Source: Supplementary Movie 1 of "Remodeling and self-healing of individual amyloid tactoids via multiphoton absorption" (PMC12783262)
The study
The authors shorten amyloid fibrils made from the milk protein β-lactoglobulin and let the suspension phase-separate in sealed glass capillaries into liquid crystalline droplets called tactoids. They use a focused pulsed infrared laser (810 nm, about 100 fs), absorbed by the fibrils through multiphoton absorption, to heat chosen regions inside single droplets, and follow what the droplets do. There are no cells.

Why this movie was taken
It belongs to tests of the laser as a "knife" at different cutting directions. A bipolar tactoid (a spindle-shaped droplet whose fibril alignment follows its surface) was cut into two parts, with the cut at 45° to its long axis. The movie follows the parts after cutting. It is a single greyscale view by polarized optical microscopy under a crossed polarizer, without fluorescent dye: aligned fibrils look bright, disordered regions dark. The printed clock runs from 0 to about 490 s. Scale bar 15 µm.

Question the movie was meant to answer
What happens to the shape and position of the two parts after the cut, if anything, and over what time?

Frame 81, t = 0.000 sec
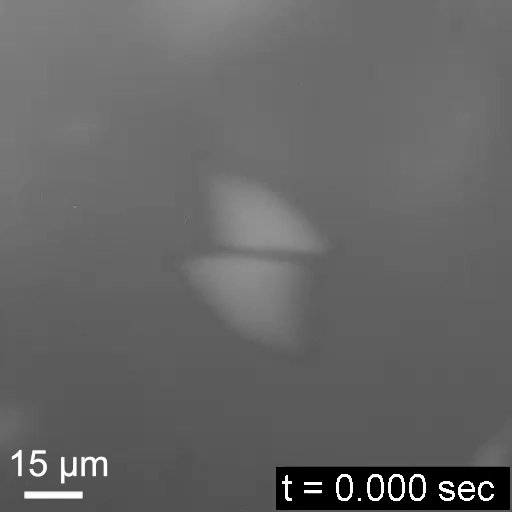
The system is a droplet of short, stiff β-lactoglobulin amyloid fibrils that has separated from a dilute, disordered suspension. Crowding makes the rods align, because lying parallel leaves each more freedom to move. In a bipolar tactoid the fibrils run along the droplet surface and converge at two poles. Its spindle shape balances interfacial tension, which favours a sphere, against anchoring of the fibrils along the surface and the elastic cost of bending their alignment.

The experiment asks how that balance recovers when the laser imposes a new boundary. An oblique cut leaves each part with one original pole and a flat face that crosses the fibrils at an angle, a shape the droplet would not choose for itself.

Here the tactoid, roughly 50–60 µm long, is already divided by a dark band about 2–3 µm wide, where aligned fibrils have probably been disordered or displaced by heating. Each part is a lopsided wedge with a sharp corner at one end of the cut, so the shape has barely relaxed. Both remain bright, so fibril order survives close to the cut. The dim flanks near the poles probably hold fibrils lying along a polarizer axis, which would keep them dark even though they are ordered.

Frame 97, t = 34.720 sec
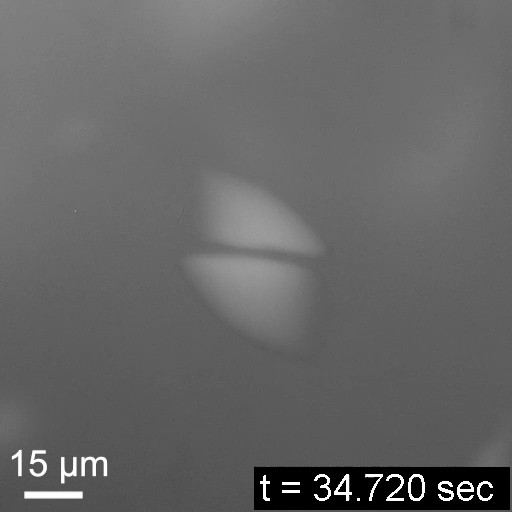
The two parts stay separate and begin to relax along their cut faces, while the overall spindle shape barely changes. Over about 35 s the faces go from nearly straight to gently curved, and the gap between them tilts by only about a degree toward the long axis. Each part's blunt corner is easing back, while its sharp corner largely persists.

Interfacial tension probably drives this rounding, and the fibrils' preference for lying along the surface may help turn the faces toward their own direction. Neighbouring fibrils must slide and rotate together, so the viscous ordered phase should reshape slowly.

Both interiors also brighten, by very roughly a fifth. Fibrils disturbed by the cut may be regaining alignment or turning away from a polarizer axis, although the coarse image quality of the first 25 s makes the size of this change uncertain.

The gap has not healed and darkens slightly, which suggests that a layer of disordered suspension separates the parts. A faint outline beyond the bright flanks supports the earlier idea that ordered material there is merely dark between the polarizers.

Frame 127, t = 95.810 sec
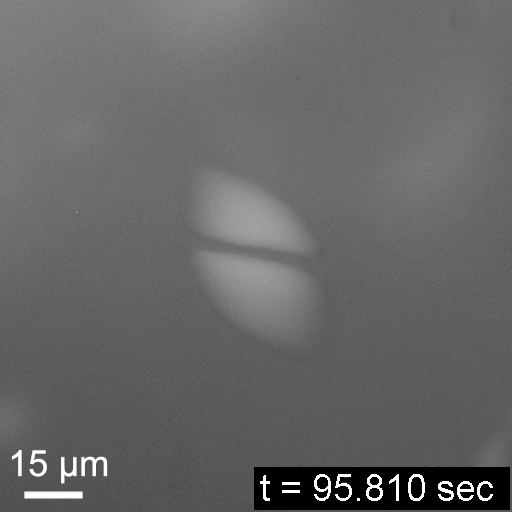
The two parts are now losing the sharp corners left by the oblique cut and beginning to move apart, without rejoining. Each acute tip draws back by roughly 2–3 µm, where high curvature makes interfacial tension pull hardest. Ordered material probably flows out of the tips into the body of each part.

The fibrils also seem to be reorienting. In each part, the dim flank opposite the retreating tip brightens and the bright area spreads outward, as if fibrils once close to a polarizer axis are turning away from it, perhaps because the new face also favours fibrils lying along it. Displacement contributes as well: in the lower part the faint outer outline, along the flank and at the original pole, itself moves outward by about 1 µm.

The centres of the two bright areas shift about 3 µm past each other along the cut, each toward its own pole, and end nearly 2 µm farther apart. Brightening flanks exaggerate this, but the gap also widens by about half a micron and darkens by nearly half, which flank brightening would not produce. The parts are therefore sliding and separating slightly as they reshape, rather than closing the cut.

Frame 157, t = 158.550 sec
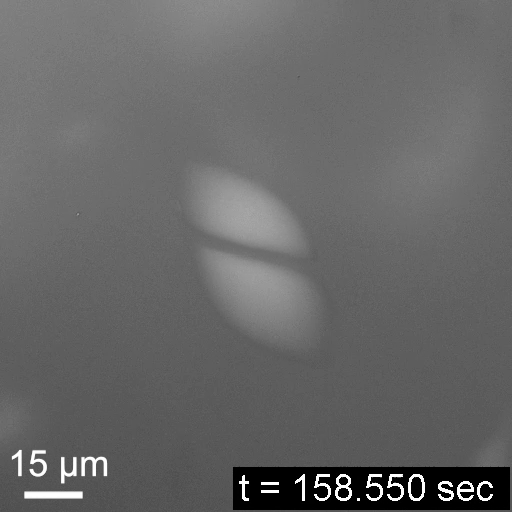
The two parts keep relaxing toward separate, spindle-like droplets and keep moving apart. Each acute tip draws back another 1–2 µm, steadily rather than in a jump, and each blunt corner becomes rounder. Each part now looks more like a small tactoid, with one end at its original pole and the other at the retreating tip. Interfacial tension and anchoring along the new face are probably removing the asymmetry left by the oblique cut, while viscous resistance keeps the pace at microns per minute.

Alignment probably adjusts along with shape. The bright area spreads into the flank opposite each tip, nearly reaching the faint outer outline. In the lower part the bright edge advances about 2 µm while the outline beside it moves only about 1 µm, so ordered fibrils there are probably turning away from a polarizer axis as well as being displaced. The long axis of the lower bright area turns by about 6°, and that of the upper by about 4°.

The gap tilts another 3–5° and widens to a little over 4 µm. The centres of the bright areas move about 2 µm farther apart, combining sliding along the cut with separation across it.

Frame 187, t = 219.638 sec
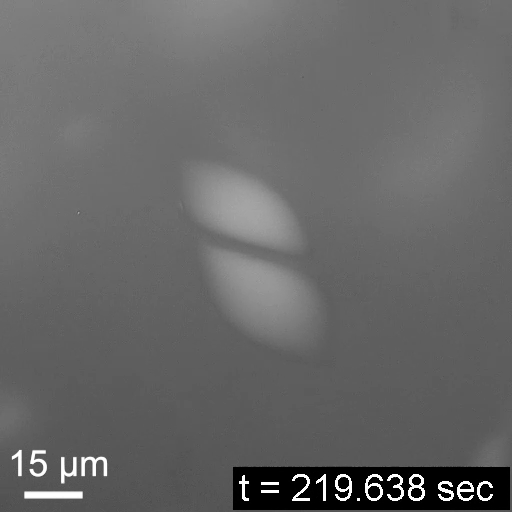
The two parts keep relaxing toward separate spindles, but more slowly. Each acute tip draws back only about 1 µm in this minute, less than in either of the two previous intervals. That fits a process driven mainly by interfacial tension: as the tips blunt and the faces become convex, the curvature pulling material inward falls, while the ordered phase still resists flow. In other work, elongated amyloid tactoids relaxed their shape along a single exponential (PMC9120485), a course that slows in the same way.

The blunt corners are now so rounded that the cut faces blend into the original flanks, and the gap flares slightly at its ends. The bright area in the upper part reaches almost to its faint outer outline, so the once-dark flank has nearly gone. Each bright area now barely grows, so the outward creep of its edges reflects mainly movement of the part rather than further brightening.

The two centres move another 1.7 µm or so apart, mostly across the cut, and the gap becomes nearly as dark as the surrounding suspension. The parts are slowly separating, with no sign of coalescence. Both interiors stay bright, so fibril order persists during reshaping.

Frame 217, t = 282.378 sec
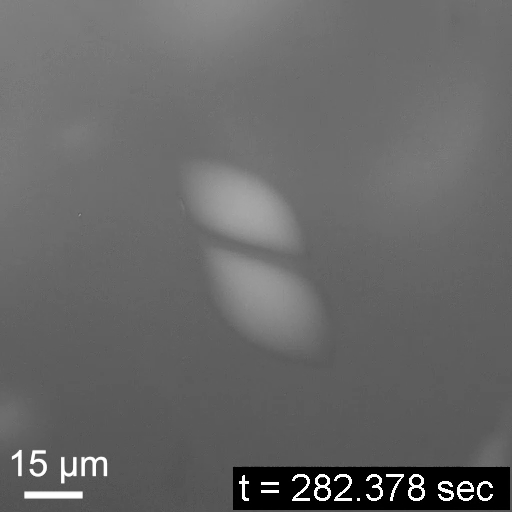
The two parts have done most of their rounding, consistent with each approaching a new balance between interfacial tension, anchoring and elasticity, but they continue to move apart. Each acute tip eases back by less than 1 µm over the minute, and the faces along the cut become a little more convex, so the gap flares slightly more at its ends. With little sharp curvature left, the force driving flow is probably weak against the viscosity of the ordered phase.

In the lower part, the bright area creeps about 1 µm further toward its original pole without growing, and the faint outline beyond it moves outward by a similar amount. Sliding of the whole part therefore explains this better than fibrils turning away from a polarizer axis. Its long axis still turns by 2–3°, while that of the upper part changes by only about a degree.

Each part now resembles a small, tilted spindle with its bright, ordered interior intact. Their centres separate by a little over 1 µm in this minute, so the disordered layer between them is not draining away and coalescence is becoming less likely.

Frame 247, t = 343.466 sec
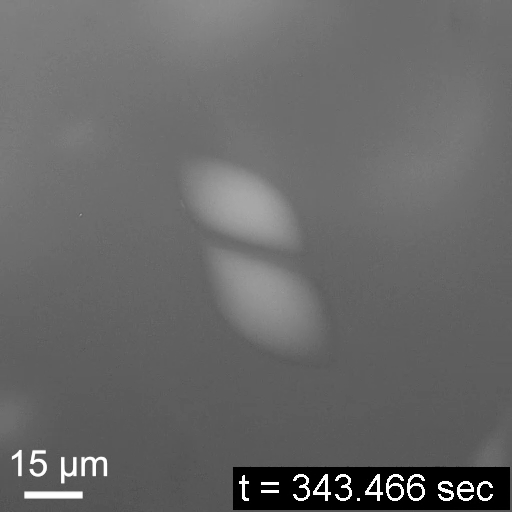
The two parts have almost stopped rounding but are still easing away from each other. Their tips draw back by only about half a micron or less over this minute, and the gap keeps nearly the same tilt. Their centres nevertheless move about 1 µm farther apart, almost entirely across the cut, and the gap is slightly wider. Sliding along the cut has nearly finished, so the remaining motion is mainly separation.

The lower part's long axis also turns another 2° or so, while that of the upper part is steady. The two parts therefore settle at different rates. Very slow relaxation in the viscous ordered phase probably continues even though the tips look nearly still.

The ends that remain pointed need not be unfinished remnants of the cut: in bipolar tactoids, fibrils converging along the surface can keep the poles sharp at equilibrium. The lower part still has a faint dark outline just beyond its bright area near the original pole, so fibrils there may remain close to a polarizer axis.

With the facing surfaces drawing apart, the parts lack the contact needed for coalescence. What pushes them apart is not shown.

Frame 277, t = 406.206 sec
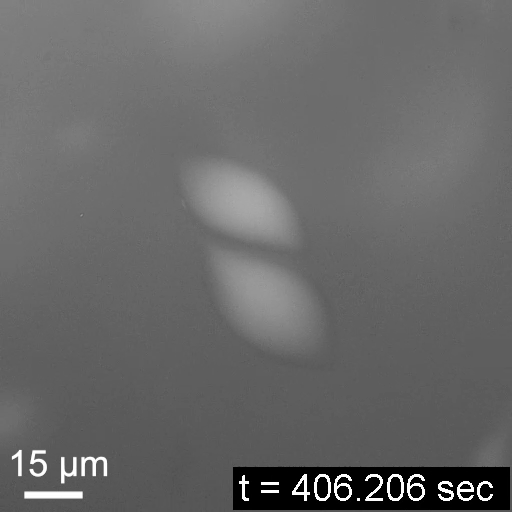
The two parts are close to a steady shape, as separate small spindles lying obliquely beside each other, but relaxation has a slow tail. Over this minute the tips next to the gap draw back by at most about half a micron, and the lower part's long axis turns by about 1.5°. The centres move another 0.8 µm or so apart across the cut, with hardly any further sliding along it. In each part the outer edge and the facing edge move the same way, so this is displacement of the droplets rather than a change in where they look bright.

The lower part's faint outline still extends past its bright area to a pointed original pole. Ordered fibrils there are probably still close to a polarizer axis, so the true droplet is a little longer than its bright region.

Nearly seven minutes after the first view, the cut has not closed, although merging would lower the interfacial energy. The gap is widening rather than thinning, so simple lack of contact is enough to explain this. A mismatch of fibril directions across the gap could matter only if the droplets met.

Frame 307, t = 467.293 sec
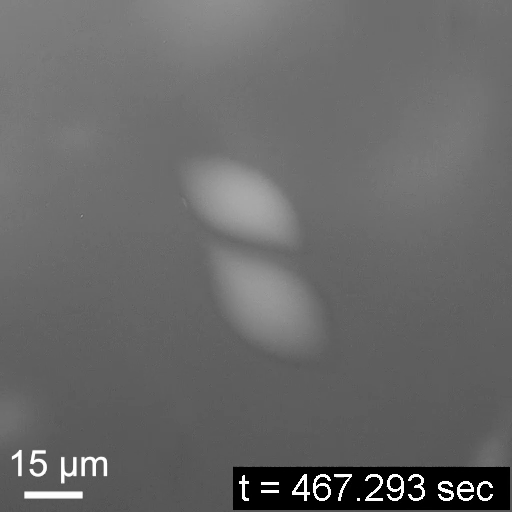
The two parts hold their shapes closely and continue only a very slow separation. Each remains a small, bright spindle lying obliquely beside the other, and the gap stays open with about the same tilt. Their centres still move roughly half a micron farther apart over this minute, and the lower part's long axis turns by about another degree. These changes are small but continue the trend of the previous minutes, each smaller than the last, so the system is approaching a balance of interfacial tension, anchoring and elasticity rather than already sitting on a plateau.

The dark outline at the lower part's original pole varies in clarity from one image to the next and shows no lasting change, so it gives no evidence of further fibril turning.

The cut has therefore produced two droplets that did most of their rounding in about five minutes and kept their internal alignment. They have moved apart by several microns without rejoining, and the disordered suspension between them keeps their surfaces out of contact.

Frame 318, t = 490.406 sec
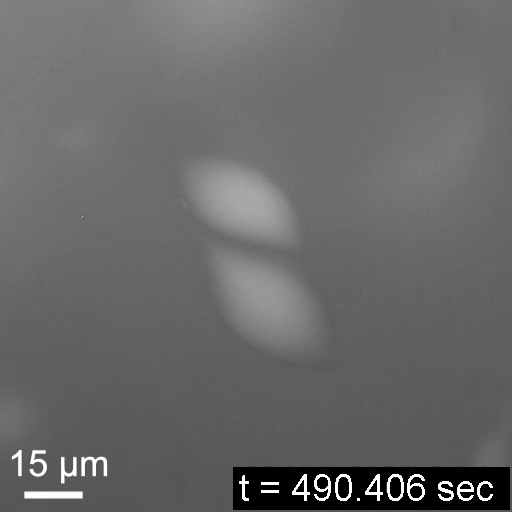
The two droplets are nearly settled: over these last 23 s their shapes do not visibly change, and their centres move apart by only about 0.1–0.2 µm, in line with the slow separation of the preceding minute. Each keeps its pointed spindle form and bright, aligned interior, as expected if interfacial tension, anchoring and elasticity are nearly balanced within it. The residual drift suggests that a slow tail has not quite finished.

The dark outline just beyond the bright area at the lower droplet's original pole remains, without any matching movement of the bright edge. Ordered fibrils close to a polarizer axis could lie there, although the outline alone does not prove it.

The open gap shows that the droplets remain separate after just over eight minutes. For coalescence they would first have to come back into contact, and nothing here is bringing them together.

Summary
Short, stiff amyloid fibrils crowd into an aligned phase inside the droplet. Its shape reflects interfacial tension, surface anchoring of the fibrils and the elastic cost of bending their alignment. At 0 s the bipolar tactoid is already divided by a narrow dark band into two skewed wedges, each with an original pole, a flat cut face and an acute corner. The corners then draw back, fastest between about 35 and 160 s, and the faces become convex. By 282 s each part is an oblique spindle. Each acute tip retreats about 6–7 µm in total, slowing with time constants of a few minutes. This fits tension-driven flow against a viscous ordered phase and resembles the exponential shape relaxation of stretched amyloid tactoids (PMC9120485), although no force was measured. The interiors stay bright, so alignment survives. Flanks that were dim at first brighten until about 220 s, probably partly because fibrils turn relative to the polarizers. The parts never coalesce; they slide past each other and move apart, and a slow tail of separation is still detectable at the end.

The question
Each part changes from a lopsided wedge to a separate spindle, mostly within five minutes, and then nearly holds its shape. The frames at 0, 95.810 and 282.378 s show this clearly. The upper part's long axis settles by about 280 s, whereas the lower part's keeps turning slowly until near the end.

Position also changes. Between 35 and 490 s the centres of the bright areas go from about 16 to 26 µm apart, each moving toward its own original pole, while the pair as a whole shifts by less than 1 µm. Sliding along the cut is almost complete by 340 s; separation across it continues at about 0.5 µm per minute after 406 s. The gap widens from roughly 3 to nearly 5 µm. Early brightening of the flanks inflates the first few microns, but after about 220 s the bright areas keep a constant size while their centres separate by almost 4 µm more. Depth and the cutting step itself are not shown.

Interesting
1. The daughter spindles' long axes lie roughly 15–25° from the parent axis, turned toward the cut line. The new face may reset the poles and fibril alignment. I am fairly confident of the shape change, less so of the fibril rotation. Quantitative polarization imaging of the alignment, over several cut angles, would test it.

2. The parts slide past each other and then separate. Sliding follows tip retreat in time, so asymmetric flow from the acute tips could drive it; elastic stress released by the cut, or growth of the disordered layer, could drive the slower separation. Confidence is high for the motion and low for its cause. Tracer particles and three-dimensional outlines would separate these, and perpendicular cuts should remove the sliding.

3. The gap widens instead of healing. In the same study's Supplementary Movies 7 and 8, larger cholesteric tactoids cut in two rejoin within minutes, zipping together from a point of contact. Lack of contact is therefore the simplest reason why these bipolar daughters stay apart, though size, phase and cut direction all differ. Pushing the daughters together with matched or mismatched axes, and imaging fibril concentration in the gap, would test whether alignment adds a barrier.

